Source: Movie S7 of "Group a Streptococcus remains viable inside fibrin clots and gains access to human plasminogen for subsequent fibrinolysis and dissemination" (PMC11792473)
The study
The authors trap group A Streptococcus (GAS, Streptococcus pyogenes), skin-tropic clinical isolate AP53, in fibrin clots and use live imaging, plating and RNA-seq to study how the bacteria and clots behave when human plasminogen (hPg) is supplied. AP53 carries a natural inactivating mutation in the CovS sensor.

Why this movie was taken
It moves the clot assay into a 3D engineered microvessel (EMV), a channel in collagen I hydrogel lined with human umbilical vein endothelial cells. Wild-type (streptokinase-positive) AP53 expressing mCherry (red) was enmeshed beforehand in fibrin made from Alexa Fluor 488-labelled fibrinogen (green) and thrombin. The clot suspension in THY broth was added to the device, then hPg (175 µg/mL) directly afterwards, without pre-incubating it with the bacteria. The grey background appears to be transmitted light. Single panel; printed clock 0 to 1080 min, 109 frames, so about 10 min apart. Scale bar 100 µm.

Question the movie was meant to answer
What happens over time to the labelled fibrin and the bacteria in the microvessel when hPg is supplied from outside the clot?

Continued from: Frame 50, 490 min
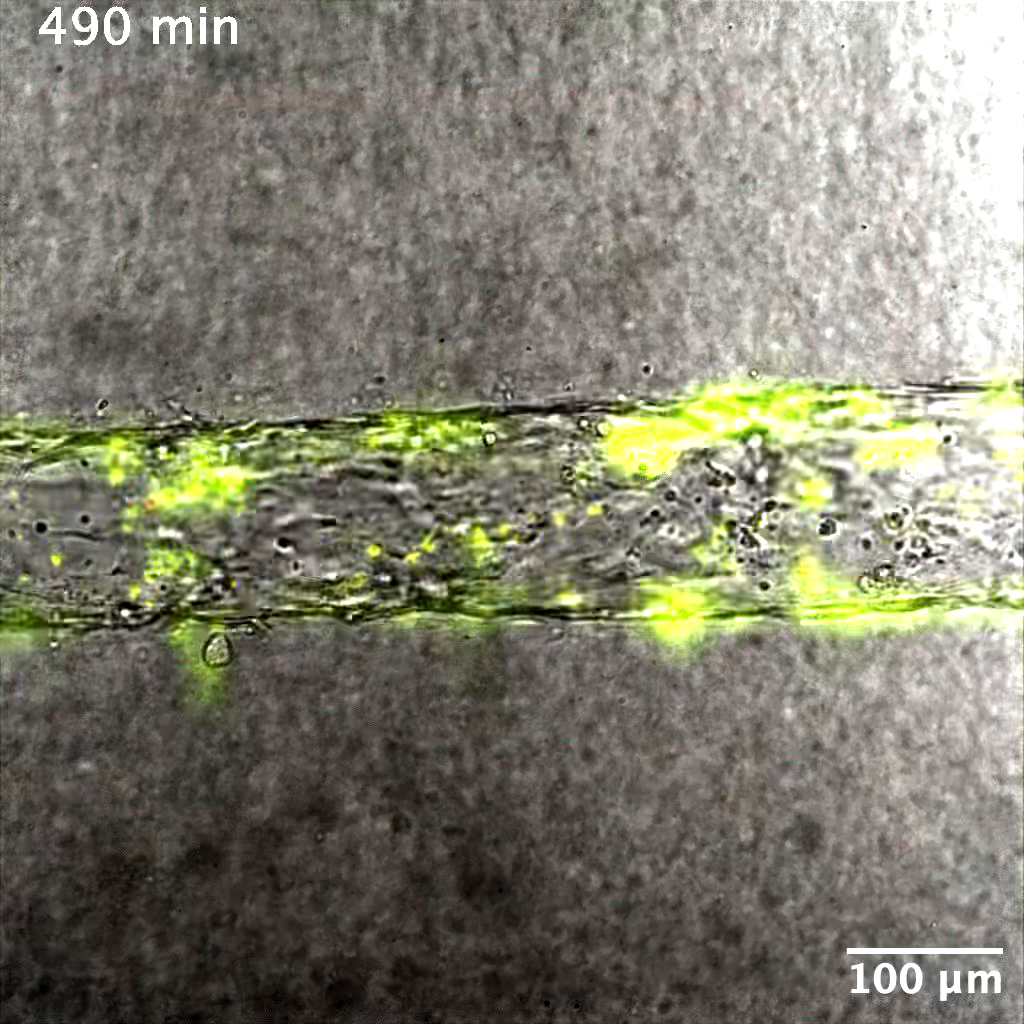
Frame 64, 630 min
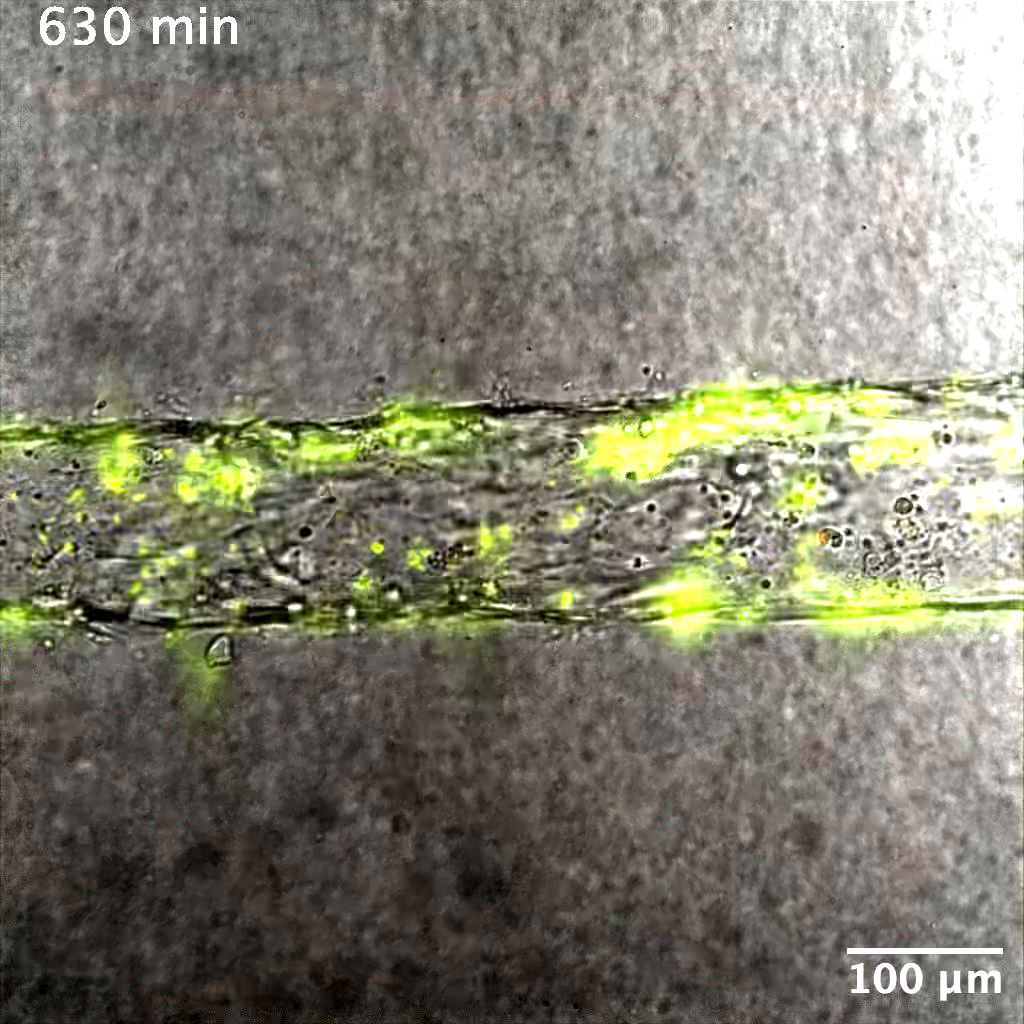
The upstream fibrin is being split and scattered, but with little or no net loss, while the large downstream clot stays anchored. The upstream clump separates into two compact knots by about 560 min. The looser clump facing it, near the opposite wall, then loses its solid core between about 580 and 630 min, leaving dots and a faint haze, and small labelled fragments become more numerous in the lumen just upstream. Total label in this stretch hardly changes, so the fibrin is mainly redistributed. Dark, irregular bodies, probably retracting HUVECs or debris, gather beside these clumps from about 560 min, so traction tearing a loose mesh fits best, although plasmin could be weakening its thin links.

Dense fibrin in the large wall mass remains, and its tip even reaches slightly further upstream, which argues against bulk lysis. The vessel holds its narrowed width, near 122 µm upstream.

The upstream mCherry spot is distinct on the clump's edge until 550 min, then becomes faint as the clump splits, so those bacteria may be hidden, out of focus or lost. The downstream focus is seen again at its usual site from about 550 min and looks larger and brighter beside a round body at 630 min. That may be growth or better focus, and one frame cannot tell.

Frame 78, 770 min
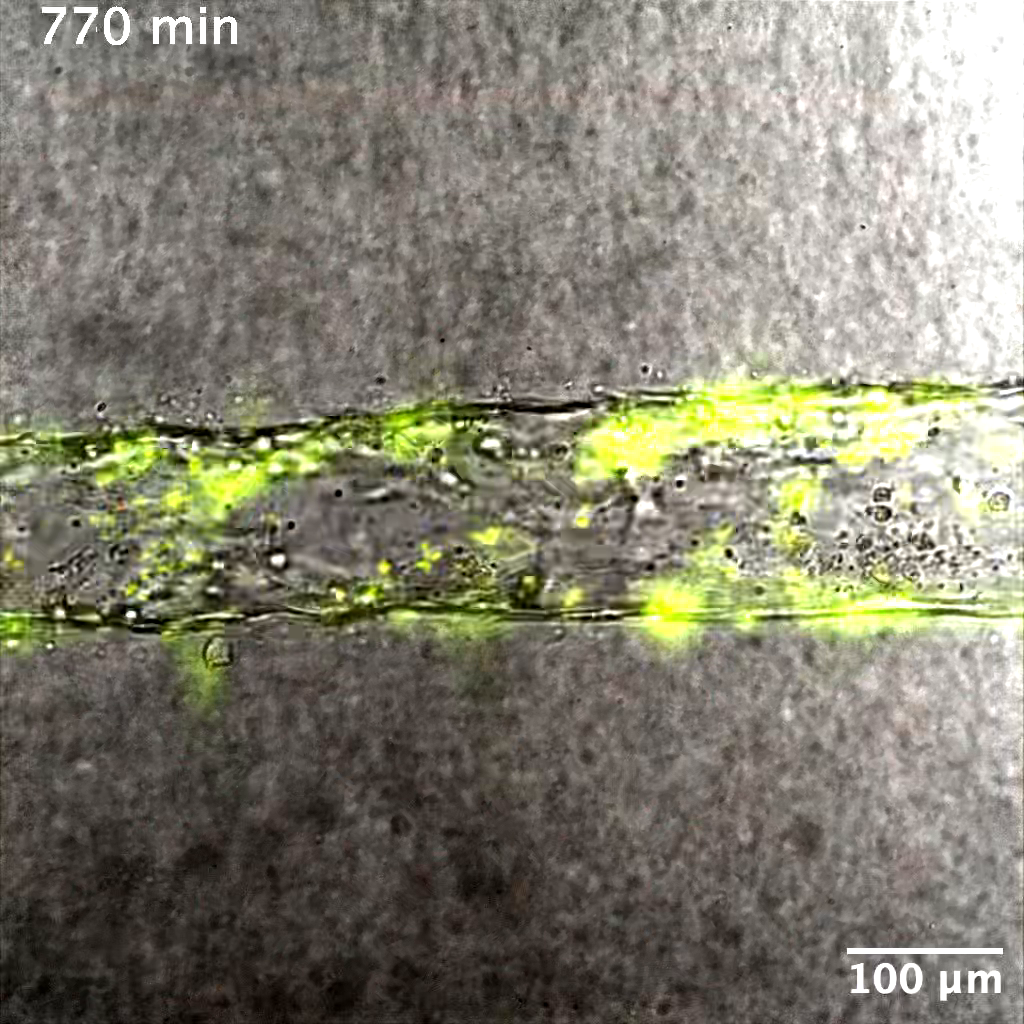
The upstream fibrin is being drawn together and stretched rather than dissolved. From about 680 to 720 min, the knot nearer the large clot sends a hazy, speckled band across the lumen to the opposite wall. It then merges with wall-attached fibrin into an oblique band, while its neighbour flattens toward the wall. The band borders a smooth, arched clear space, as if a HUVEC sheet or fibrin mesh were under tension. Label in this stretch stays at about its earlier level, although plasmin could still be softening the mesh. The vessel stays narrowed, near 121 µm upstream, so the lining still holds its tension.

Dense fibrin in the large clot remains bright and anchored. Beside it, the round bodies give way to a crowd of smaller granules, mostly a few micrometres across, probably fragmenting or dying HUVECs, though the cause is unknown.

The downstream mCherry focus stays larger and brighter to about 650 min, then dims at the same place and is no longer distinct after about 710 min, so its brightening was not sustained growth. A faint mCherry spot becomes visible near the upstream knot from about 680-700 min, close to where the earlier one faded, so it is probably the same bacteria rather than new ones. Sustained outgrowth is not established.

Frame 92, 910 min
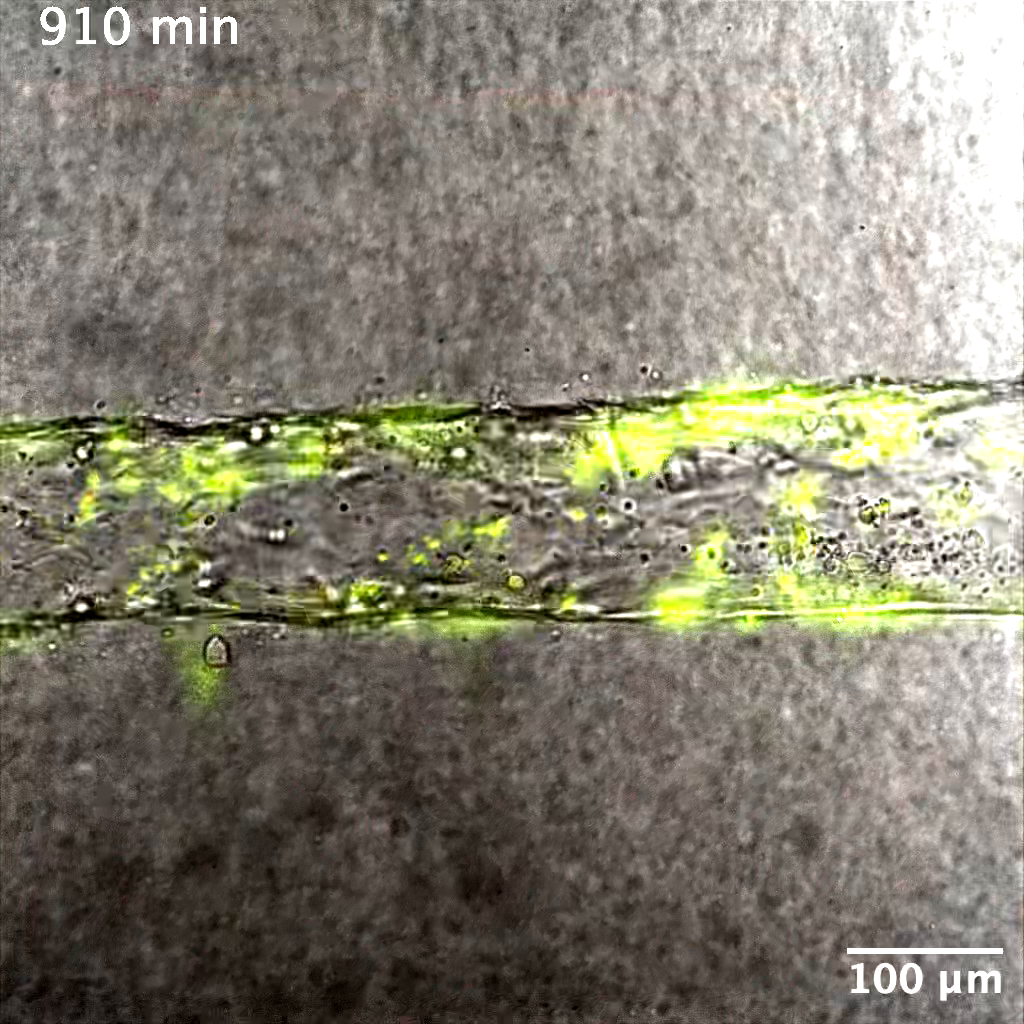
The vessel's smaller fibrin deposits are probably starting to dissolve, while the large clot holds after 15 hours. Between about 870 and 910 min, label falls by roughly a fifth in both the knot on the opposite wall and the upstream fibrin, without gathering elsewhere. The large clot and the label in the gel outside the wall stay constant, which argues against simple dimming. Plasmin reaching the thinner deposits first would fit, though cell movement or focus could contribute.

Before that, HUVECs were still reshaping the upstream fibrin. The oblique band loses its lumen-spanning part, its foot gathers into a compact cluster of fibrin dots by 840-860 min and is sparser by 910 min, and the rest lies flatter along the first wall. The arched edge beside the clear space sharpens to about 860 min and then fades, as a HUVEC sheet or fibrin mesh might when tension relaxes.

Fibrin in the large clot stays anchored, although its upstream tip looks hazier and streaked. The granules downstream look more scattered, probably cell debris dispersing.

A grainy, weakly mCherry-tinged patch, roughly 10-20 µm across, appears beside fibrin near the opposite wall at 790 min and stays in most frames to 910 min. It may be bacteria growing on the fibrin, but its signal rises and falls too much to show steady growth. The upstream spot also flickers at the fibrin edge.

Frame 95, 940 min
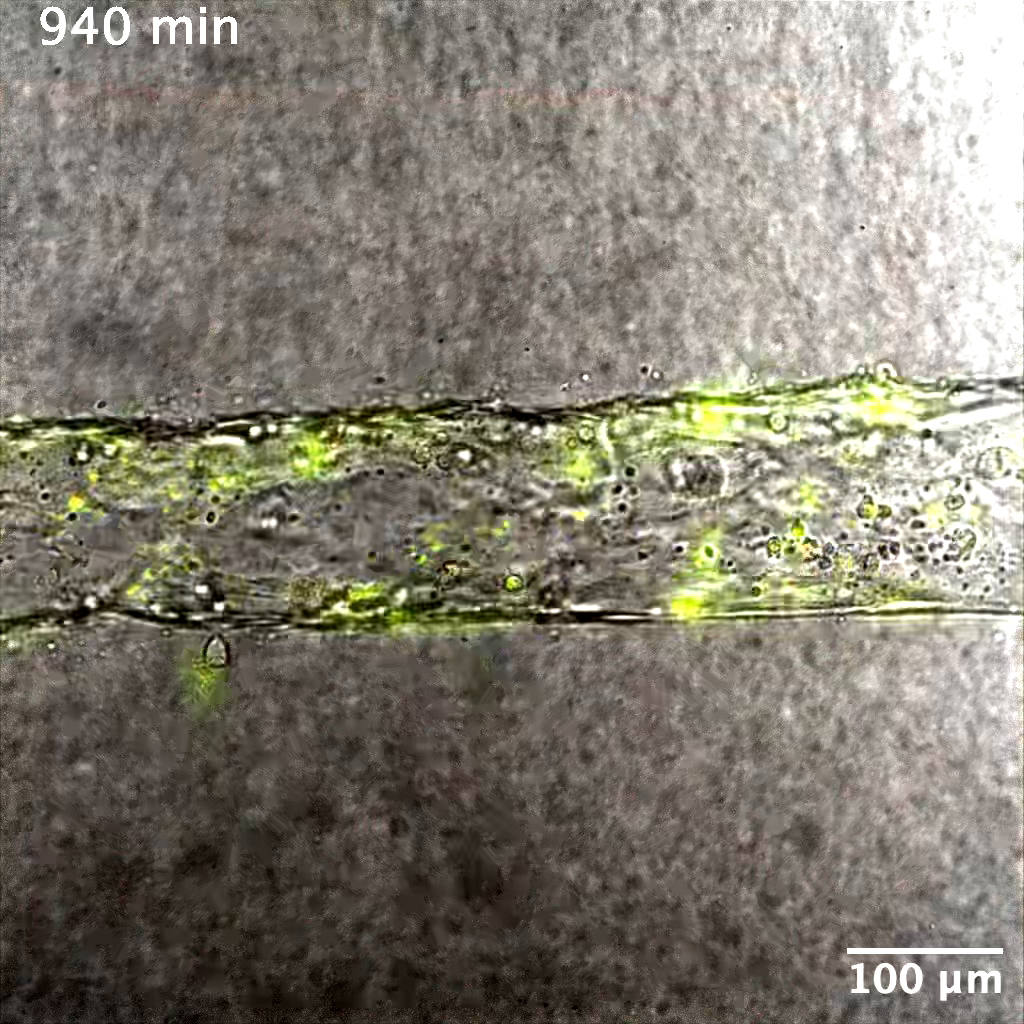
Fibrin in the vessel is now disappearing in bulk, the first strong sign of clot-wide lysis. The large wall-attached clot thins slightly by 930 min, then over the next 10 minutes its bright area roughly halves to a few separate patches, exposing strands and cell borders beneath. Upstream fibrin and the label along the opposite wall, already waning, fade too, without new clumps collecting elsewhere, so traction alone is unlikely. Label in the gel outside the wall largely persists, which argues against simple dimming, though a focus change could exaggerate the drop.

Plasmin amplification would fit this late, abrupt loss: in other work, partial cutting exposes lysines that bind more plasminogen, until the mesh fails and soluble fragments diffuse away. In earlier flat-clot imaging of the same strain with plasminogen, most label was also lost within about 20 minutes of onset (PMC8230121).

HUVECs also rearrange: a round, grainy body about 40 µm wide becomes distinct beside the clot, probably a retracting cell or cell cluster.

The long-lived downstream mCherry focus is distinct again at its usual site at 920-930 min, so it is not a new arrival. Beside the opposite wall, the formerly tinged patch has become a finely grained area about 20 µm across by 940 min, possibly a bacterial microcolony, although it carries little mCherry now. Release of bacteria is not yet clear.

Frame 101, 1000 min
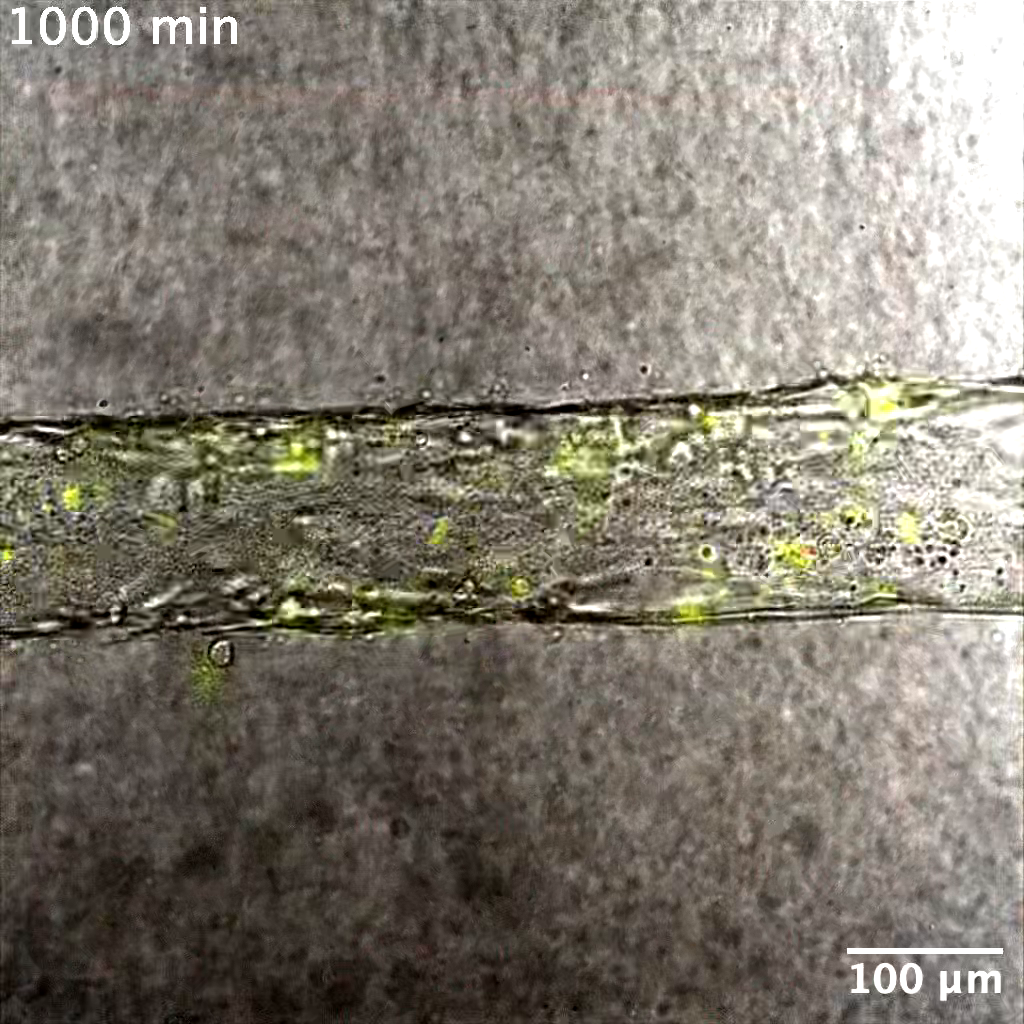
Fibrinolysis continues but slows, leaving scattered remnants. The brightest remnant of the large wall-attached clot shrinks to a small spot by 950-960 min, and label along both walls thins. After that, the surviving patches change little, while a wall-attached patch on the opposite side fades more gradually. The lost fibrin does not collect elsewhere, supporting plasmin cutting it into soluble fragments. Label in the gel outside the wall persists but is somewhat fainter, so focus or dimming may exaggerate the loss. Remnants may be denser or less accessible to plasmin.

A fine, even stippling develops across the lumen from about 960-970 min and is widespread by 1000 min, but not in the surrounding gel. This is probably released bacteria multiplying in the broth, though fine cell debris is possible. General mCherry has not risen with it; only the focus among the downstream granules is distinct, on fibrin. Low oxygen could limit mCherry maturation in a dense culture.

The large round body loses its outline by 970 min, as if a HUVEC had collapsed or left focus, and many upstream granules vanish.

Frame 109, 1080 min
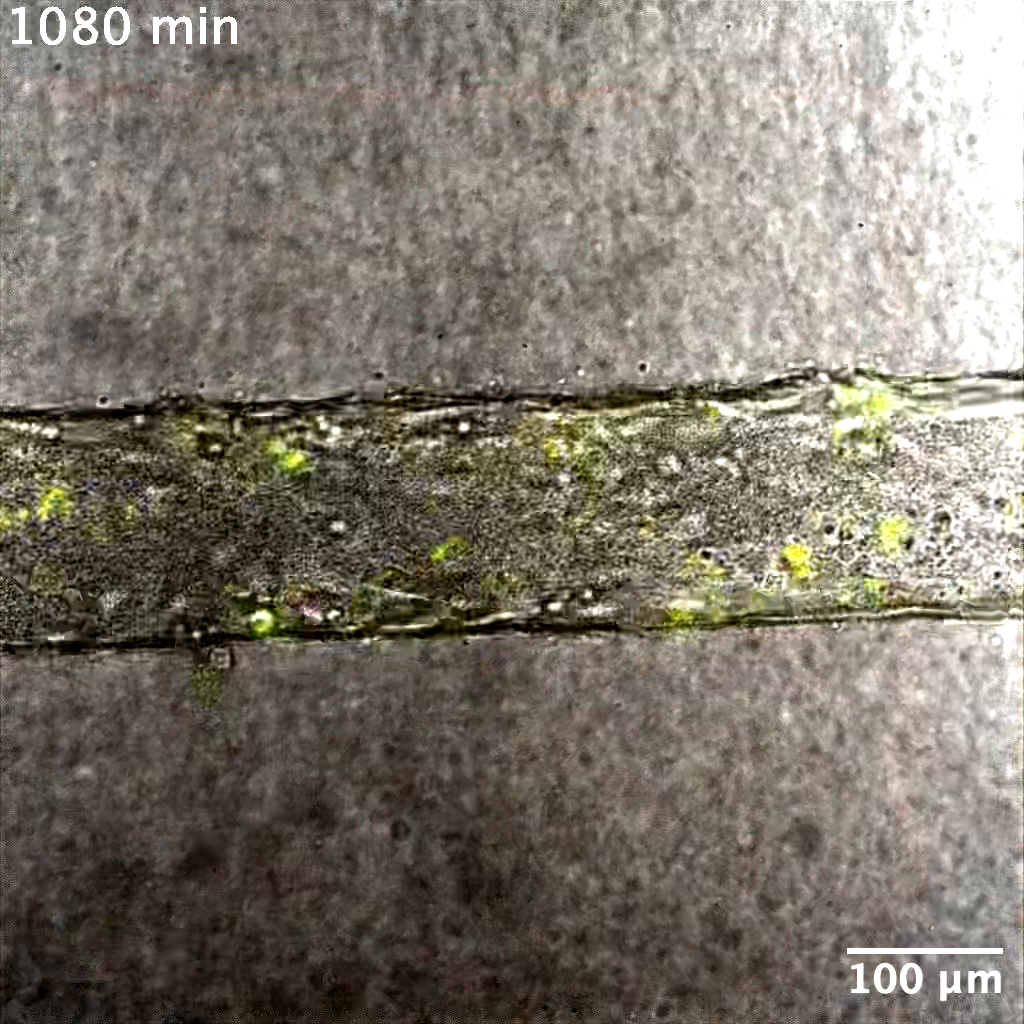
Bacteria probably now fill the lumen: the stippling grows steadily denser and coarser from wall to wall, still stops at the collagen gel, and hides much of the endothelial detail. Light passing through the upstream lumen falls by about a quarter from 1000 to 1080 min while the gel stays constant, as a thickening suspension would cause. A progressive increase confined to the broth fits multiplying GAS better than dispersing cell debris. mCherry still does not rise appreciably with it. Only a small reddish focus by the fibrin knot near one wall becomes clearer from about 1050 min, so identity rests mainly on transmitted-light texture.

Fibrin loss has nearly stalled. Remnants spread, loosen or thin slightly, but many persist, so clearance is extensive rather than complete. Plasminogen may be running low, or these pieces may resist plasmin.

The vessel also springs open, its upstream half widening by about 16 µm, from 131 to 148 µm, until its wall reaches the round body that lay just outside. This undoes the earlier narrowing. The gel on both sides moves outward by about 3 µm, so the surrounding collagen is recoiling or being pushed, not simply being eaten away at its surface. Loss of HUVEC tension fits best, perhaps because plasmin or toxins loosen their grip, though gel softening or swelling could contribute. The borders remain traceable, but this cannot show whether the lining is alive or leak-proof.

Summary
Fibrin in this endothelium-lined channel can be cut only once plasminogen becomes plasmin. In other work, GAS streptokinase drives that activation without needing host activators. From 0 to about 870 min, the fibrin clots stayed anchored and kept most of their label. HUVECs probably rearranged them: strands formed and retracted beside the large clot (170-400 min), round bodies gave way to granules (490-770 min), and upstream fibrin was split, stretched and regrouped (560-860 min). Over the same time the upstream vessel narrowed from about 144 µm at 60 min to 121 µm by 490 min and stayed narrow, as contractile HUVECs pulling on collagen would do. Two mCherry foci could be followed on and off for most of the movie, moving with the fibrin and without sustained enlargement. Smaller fibrin deposits began to lose label at about 870-910 min. Between about 930 and 960 min, the large clot and much of the wall-associated fibrin disappeared without collecting elsewhere, as expected if plasmin made soluble fragments. Loss then slowed, leaving remnants at 1080 min. Fine stippling appeared in the lumen from about 960-970 min and thickened until it filled the channel but not the collagen, most likely multiplying GAS. The vessel reopened by about 16 µm over the last 80 min, to 148 µm, and the gel on both sides moved outward.

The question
Fibrin stayed largely in place for about 15 h, then was extensively but incompletely cleared, and bacteria probably came to fill the lumen afterwards. The movie answers the fibrin part fairly clearly: compare 0, 490 and 910 min with 940-1000 and 1080 min. It answers the bacterial part only partly. The dense, darkening texture at 1080 min fits outgrowth, but mCherry did not rise appreciably with it, and no frame follows bacteria leaving a clot. In the study's companion vessel with plasminogen pre-incubated with the bacteria, stippling also thickened as the clots dissolved, there with rising mCherry, which supports this reading. The cause stays open in this vessel. In flat clots, streptokinase-deficient AP53 did not dissolve fibrin, and wild type without added plasminogen did so only slowly (PMC8230121). Without those controls in a microvessel, endothelial activators could still contribute.

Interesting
1. Lysis was late and abrupt, just before the stippling became visible. In the companion flat-clot movie with plasminogen, fibrin was lost within about 4-5 h. In another companion microvessel, where mCherry was abundant from the start, much fibrin was gone by about 6 h; its caption does not state the plasminogen condition. A low bacterial load, slow to reach a streptokinase threshold, is therefore a reasonable guess. The companion film of fibrin-trapped wild type shows little growth over 10 h, so growth may need local loosening first. I am moderately confident in the timing and less so in the cause. Varying the inoculum, adding streptokinase with hPg at the start, and measuring plasmin activity would test it.

2. The presumed dense culture was nearly dark for mCherry. Low oxygen or acid may limit the fluorophore, which needs oxygen to mature (PMC10386293), or the reporter may be lost or weakly expressed. mCherry did rise in both companion vessels, so oxygen alone may not explain it. I am fairly sure of the mismatch but not its cause. Plating with and without selection, DNA staining, and re-oxygenating samples would separate these.

3. The vessel contracted for hours, then recoiled after the clots dissolved. HUVEC tension probably built up and then failed. In keratinocyte wounds, the same strain plus plasminogen makes the cell layer retract, with integrin β1 relocalising (PMC8230121), so plasmin could loosen HUVEC anchorage too. GAS toxins, the THY broth or gel softening could also contribute. The mechanism is a guess. Viability dyes, sterile broth controls, toxin mutants, protease inhibitors and collagen imaging would help.

